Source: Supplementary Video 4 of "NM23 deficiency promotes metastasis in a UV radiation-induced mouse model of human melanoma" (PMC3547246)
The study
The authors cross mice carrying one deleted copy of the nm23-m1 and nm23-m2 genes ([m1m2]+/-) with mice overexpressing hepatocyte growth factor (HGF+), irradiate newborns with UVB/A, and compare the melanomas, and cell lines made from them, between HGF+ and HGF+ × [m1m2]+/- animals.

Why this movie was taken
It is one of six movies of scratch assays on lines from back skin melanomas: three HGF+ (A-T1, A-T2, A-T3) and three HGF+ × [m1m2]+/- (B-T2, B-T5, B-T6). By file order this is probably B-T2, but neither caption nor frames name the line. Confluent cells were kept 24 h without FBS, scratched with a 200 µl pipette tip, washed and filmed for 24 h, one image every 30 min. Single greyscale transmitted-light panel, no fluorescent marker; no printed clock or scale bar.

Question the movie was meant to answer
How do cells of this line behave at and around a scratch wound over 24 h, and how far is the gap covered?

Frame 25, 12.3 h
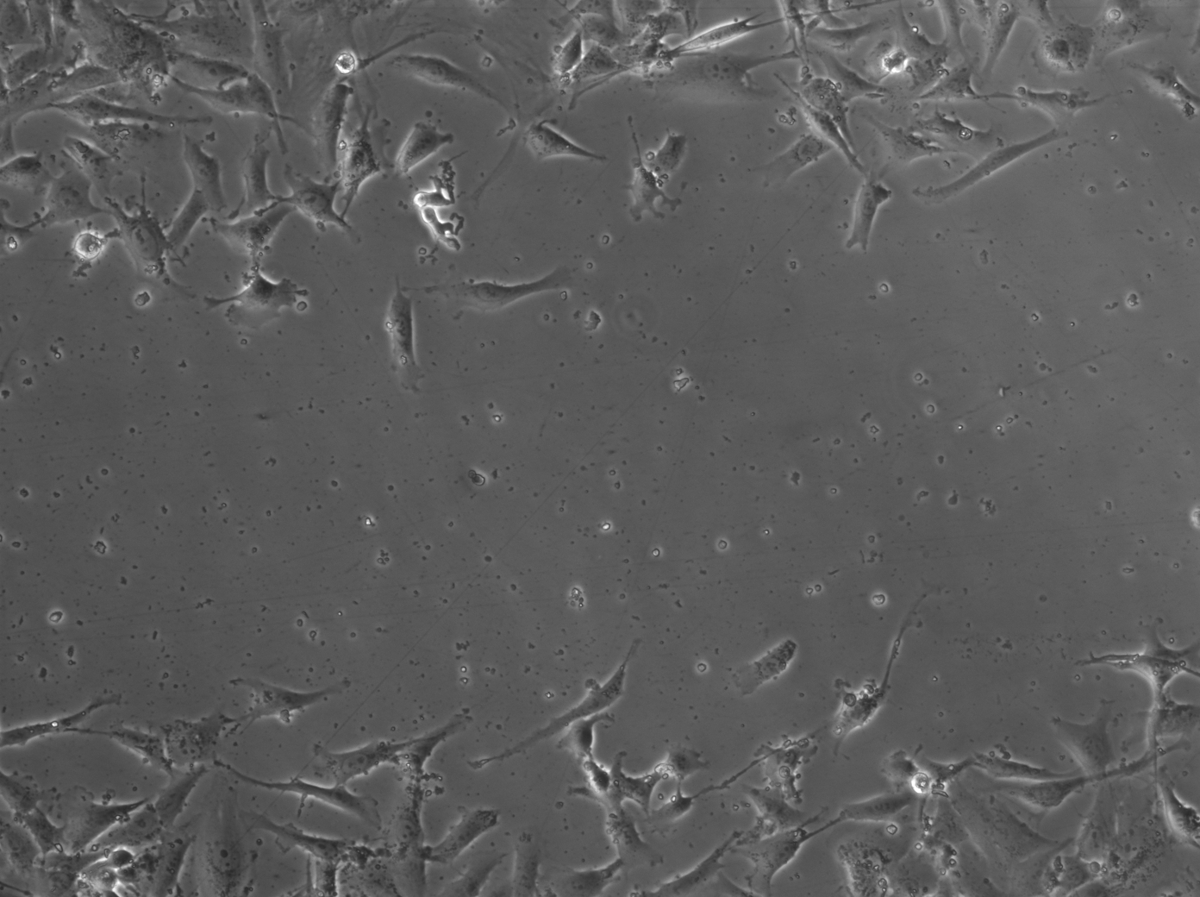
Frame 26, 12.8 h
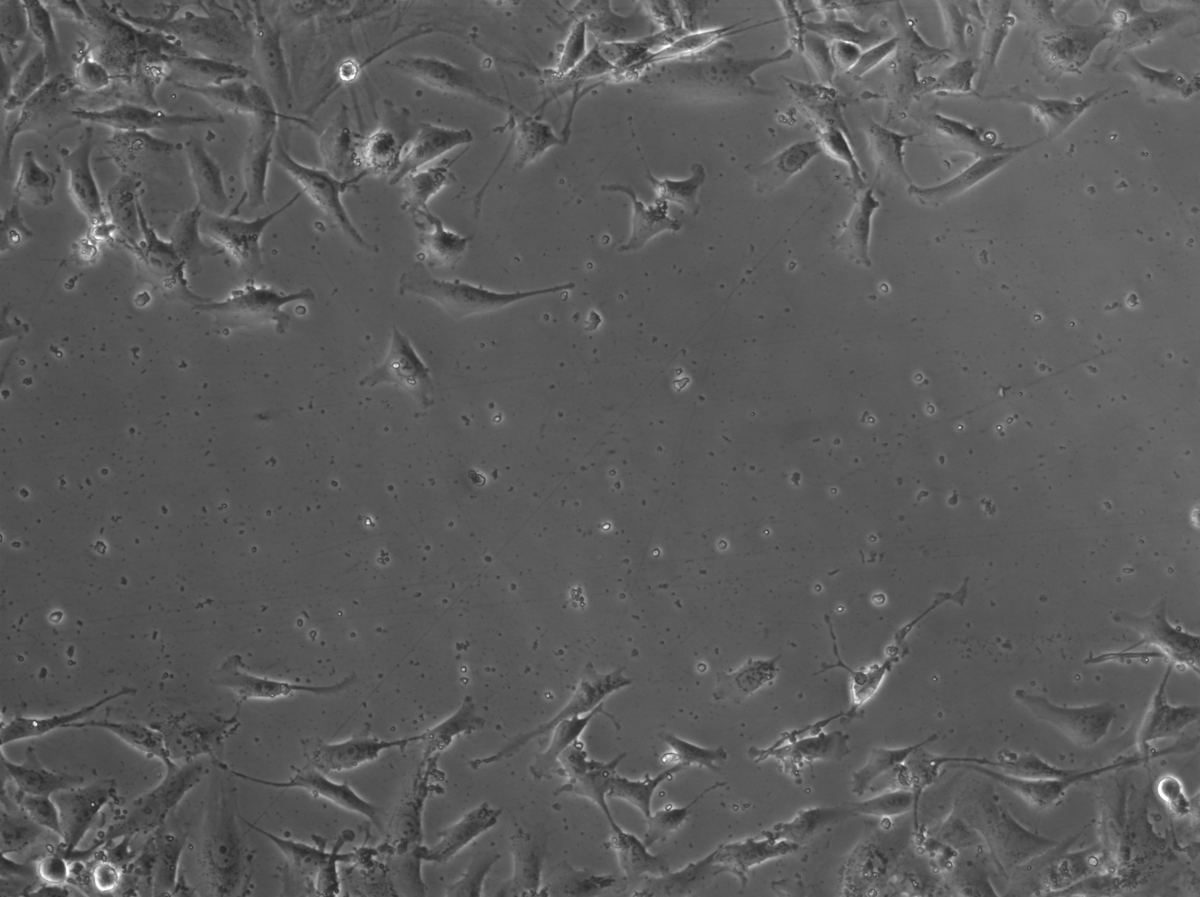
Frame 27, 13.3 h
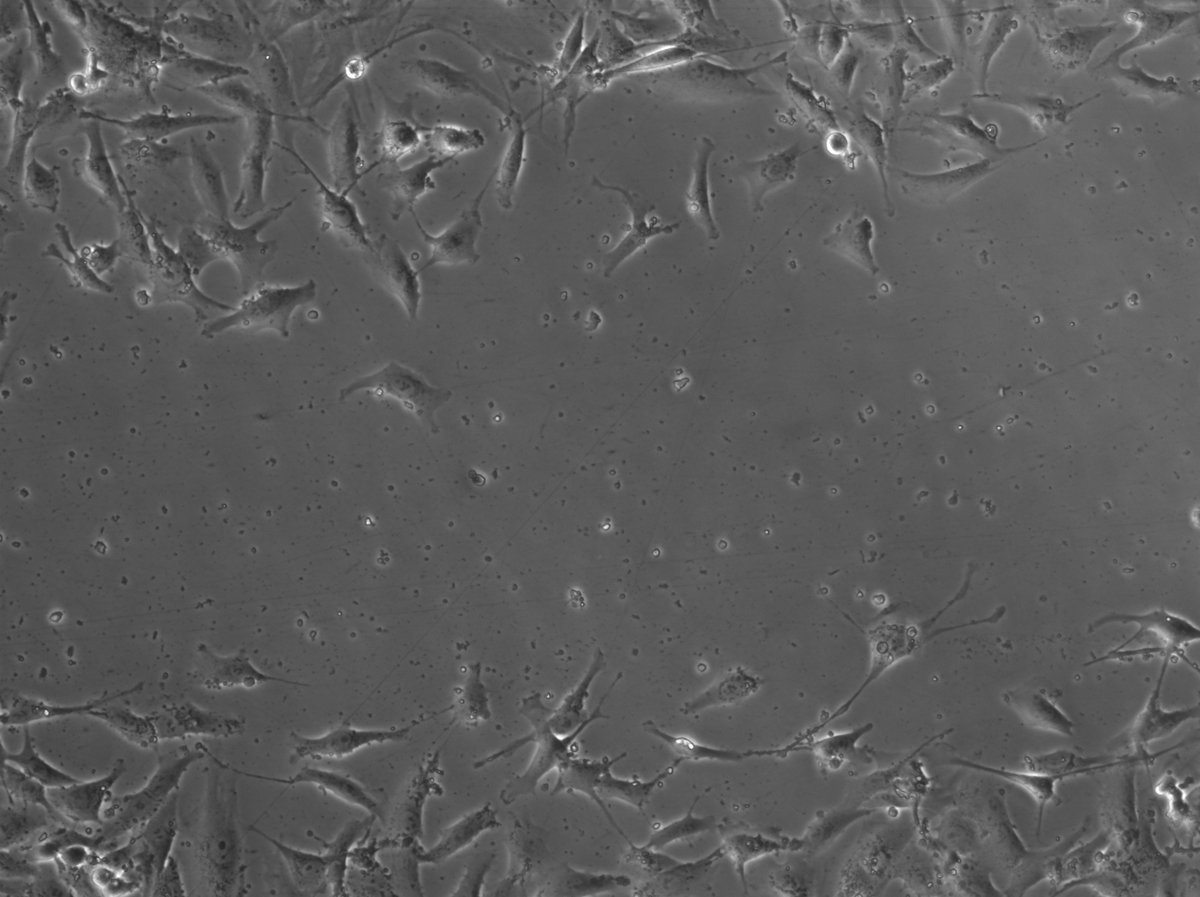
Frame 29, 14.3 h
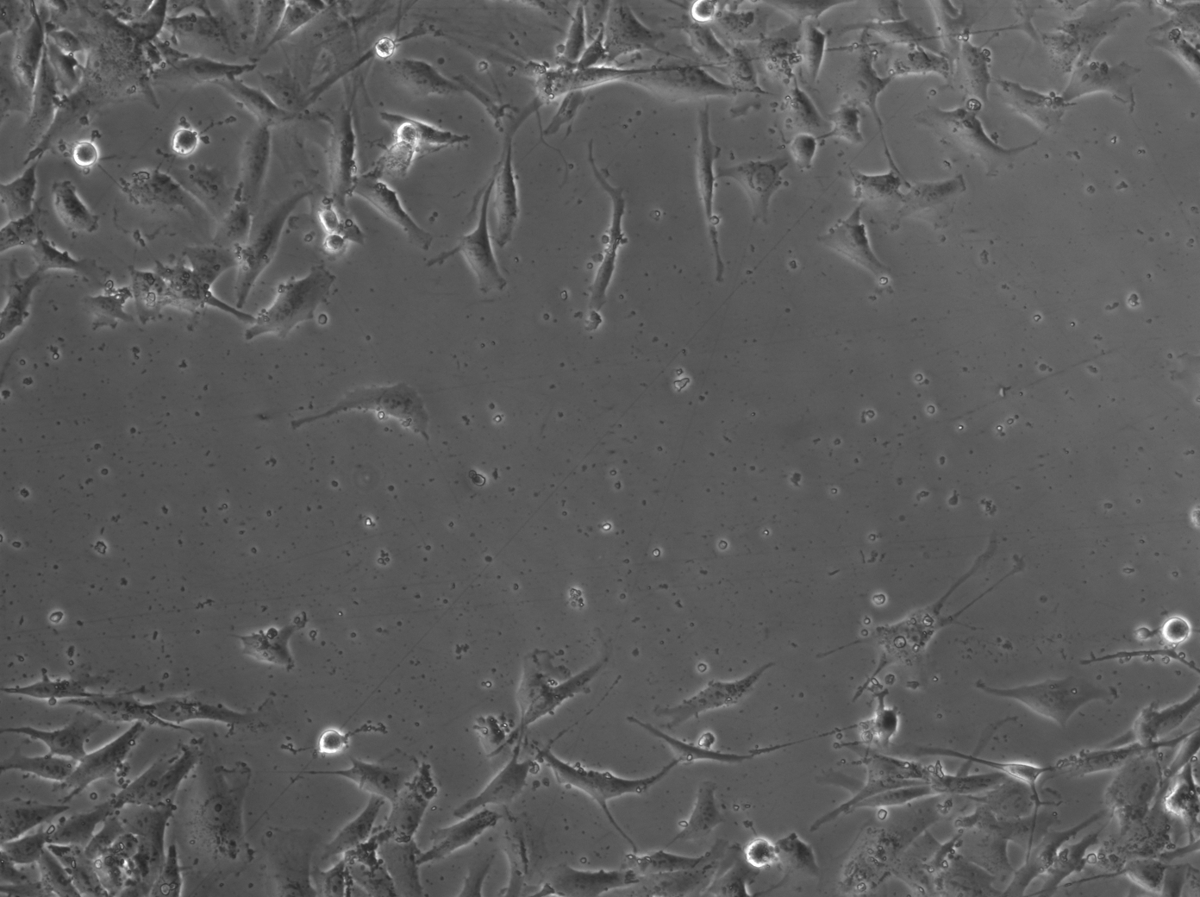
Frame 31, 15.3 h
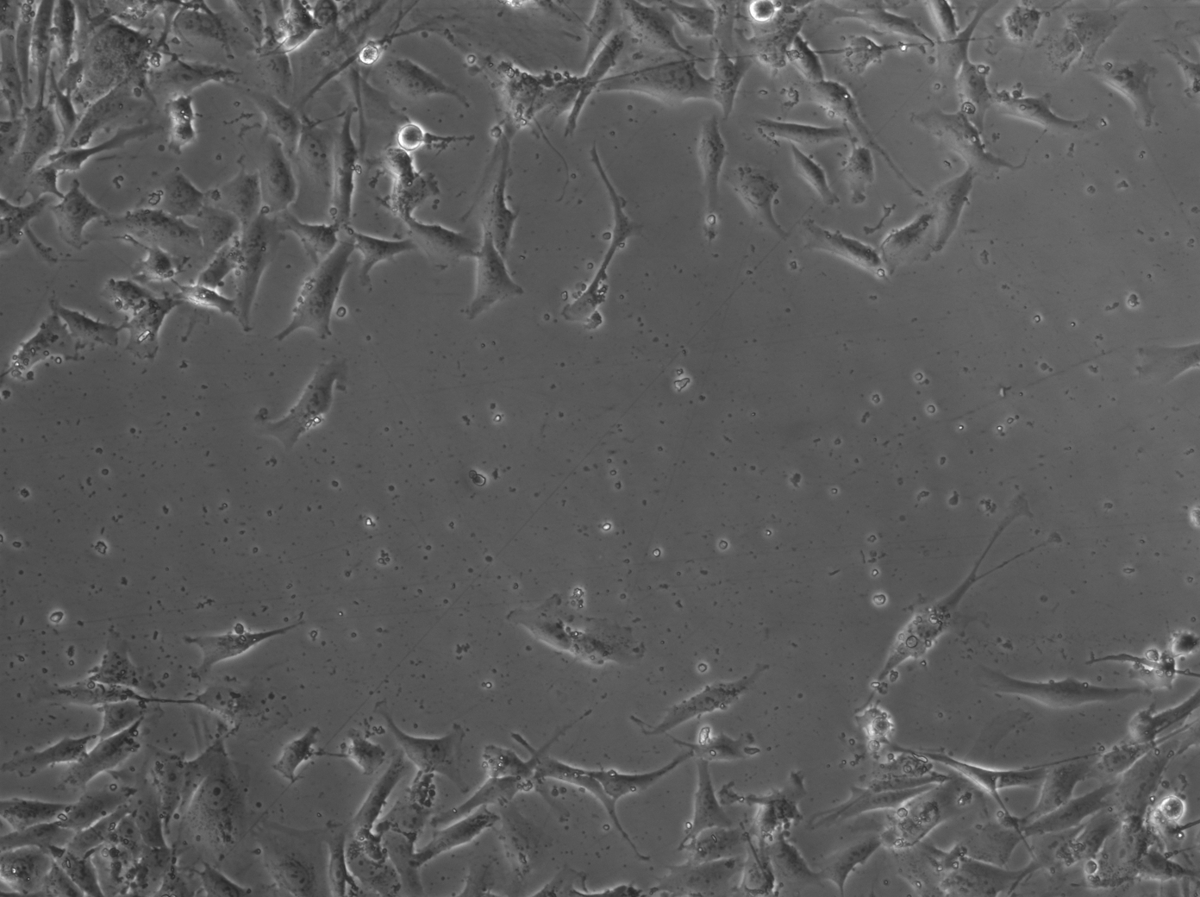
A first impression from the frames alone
The dense cluster's front stalls halfway through the film while the opposite margin keeps advancing. Seen: the former leader and its daughters carry this front inward until about 12-13 h. After that the main body of the cluster stays near the same line to 24 h, and locally falls back between 17.4 and 24 h, apart from loners and one long edge cell. The cluster keeps dividing and filling in behind that line. The facing margin clearly moves inward over the same hours. Inference: much of the late closure in this part of the field comes from one side, so the total gap hides a local stop that is not explained by lack of cells or of space. Possible causes are tension in edge cells, local matrix or plastic damage, repellent contacts, or a shift from moving to dividing.

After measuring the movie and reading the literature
Part of one wound edge stops advancing late
In one film of a scratch wound in mouse melanoma cells, the most crowded third of one edge (1 of 6 edge stretches) stops advancing for the last six to seven hours while the cells facing it keep coming; the cause was not tested.

Two limits come first. The cause of the stop was not tested, and the one-sided pattern did not repeat: it occurs in 1 of 6 edge stretches in this movie and in 0 of 18 in the three other movies that could be tested, using cut-offs chosen after seeing the pattern. The two fastest lines close too early to test.

Within this one film the stop is real. The crowded top-left edge advances at 15-16 px/h for 12 h and keeps nearly that pace to 17 h. It then makes no net advance, its median position slipping back 15-39 px by 23 h. The first reader placed the stop at 12-13 h, which is too early. The area covered by cells tells the same story without drawing an edge, and the facing bottom-left area keeps growing at 10-13 px/h. Drift is too small to matter.

The stop belongs to a stretch, not to a side. The top right is faster late than early. Averaged from 12 h, the two edges advance about equally with the looser trace; from 17 h, with loners strictly excluded, the top is slower but still moving. Some of the imbalance is bookkeeping, since cells shed by the top leave its trace and one is later counted with the bottom. The cluster also stops filling at about the time its edge stops, so it does not keep packing behind a fixed line.

What changes in the cells? Flow estimates, exact for rigid test shifts, show top-left edge cells losing inward direction more than speed. But a similar loss appears at top middle, and earlier at top right while that edge still advanced. Loss of direction therefore does not by itself predict a stop. By eye, late edge cells lie along the margin, and one loner hovers in open space. Tension, repulsion and local surface damage all remain possible. Round-cell counts give no support for a switch to division, but they are too crude to refute it.

Pauses of at least 7 h in narrower stretches are found in the three slower lines, yet there they are hard to tell from plain slowness; in M8 both sides slow together.

The paper plots pooled closure and mean speed, and notes that these lines move mainly as detached cells; Figure 5 does not separate the edges. A ten-line study already reports strong speed differences along one edge, detaching and re-entering cells, and late slowing in some lines. What is left is one example from one field: a useful caution about closure totals, and not evidence of a new behaviour.

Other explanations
1. Contact repulsion by loners or the approaching edge (0.15): loners lie just ahead of the stop; no collision-linked turning was measured, and bottom left is not slowed.
2. Local damage or matrix barrier (0.1): no scratch or debris line seen by eye; cells enter the gap in front, which does not exclude a barrier at the line itself. No stain.
3. Edge-cell tension (0.1): edge-parallel cells fit; a hovering free cell (n=1) argues weakly against its being the only cause.
4. Shift from moving to dividing (0.05): bright round-cell sightings at top left are 16 object-frames in 0-12 h and 18 in 12-24 h, of which 5 fall in 17-24 h. Crude, not checked by eye, repeats the same cell over frames and includes dying cells; so unsupported, not refuted.
5. Measurement choice: dropping loners from the top and capturing one at the bottom exaggerates the imbalance, but area still shows the stop.

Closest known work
Nearest opened: PMC7991799. Ten cell lines in scratch wounds: dramatic velocity differences along one wound edge, cells that detach and may re-enter, and after 12 h more detached cells with slower monolayers in HT1080 and A549. Left as new: one melanoma field where a stretch that led early stops at about 17 h while the facing stretch does not; a detail, not a new kind.
PMC6110746 (opened): leaders with limited territory in epithelial sheets; forces measured, cohesive cells, so only an analogy.
PMC4208362 (passages): leading-edge position alone cannot separate motility from division; relevant caution.
PMC3878834 (melanoma colony spreading) and PMC4398973 (contact repulsion): abstracts only.

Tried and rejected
First all-movie run returned nothing and was repeated at lower resolution. Loose traces rejected for fusing debris and margins. Onset at 12 h rejected. Stage drift rejected. My earlier wording that the other slow lines repeat the stall is withdrawn: the matched test gives 0 of 18 thirds. My earlier statement that flow underestimates fast cells was not borne out by rigid shifts up to 12 px. Flow as a predictor of where the front stops rejected.

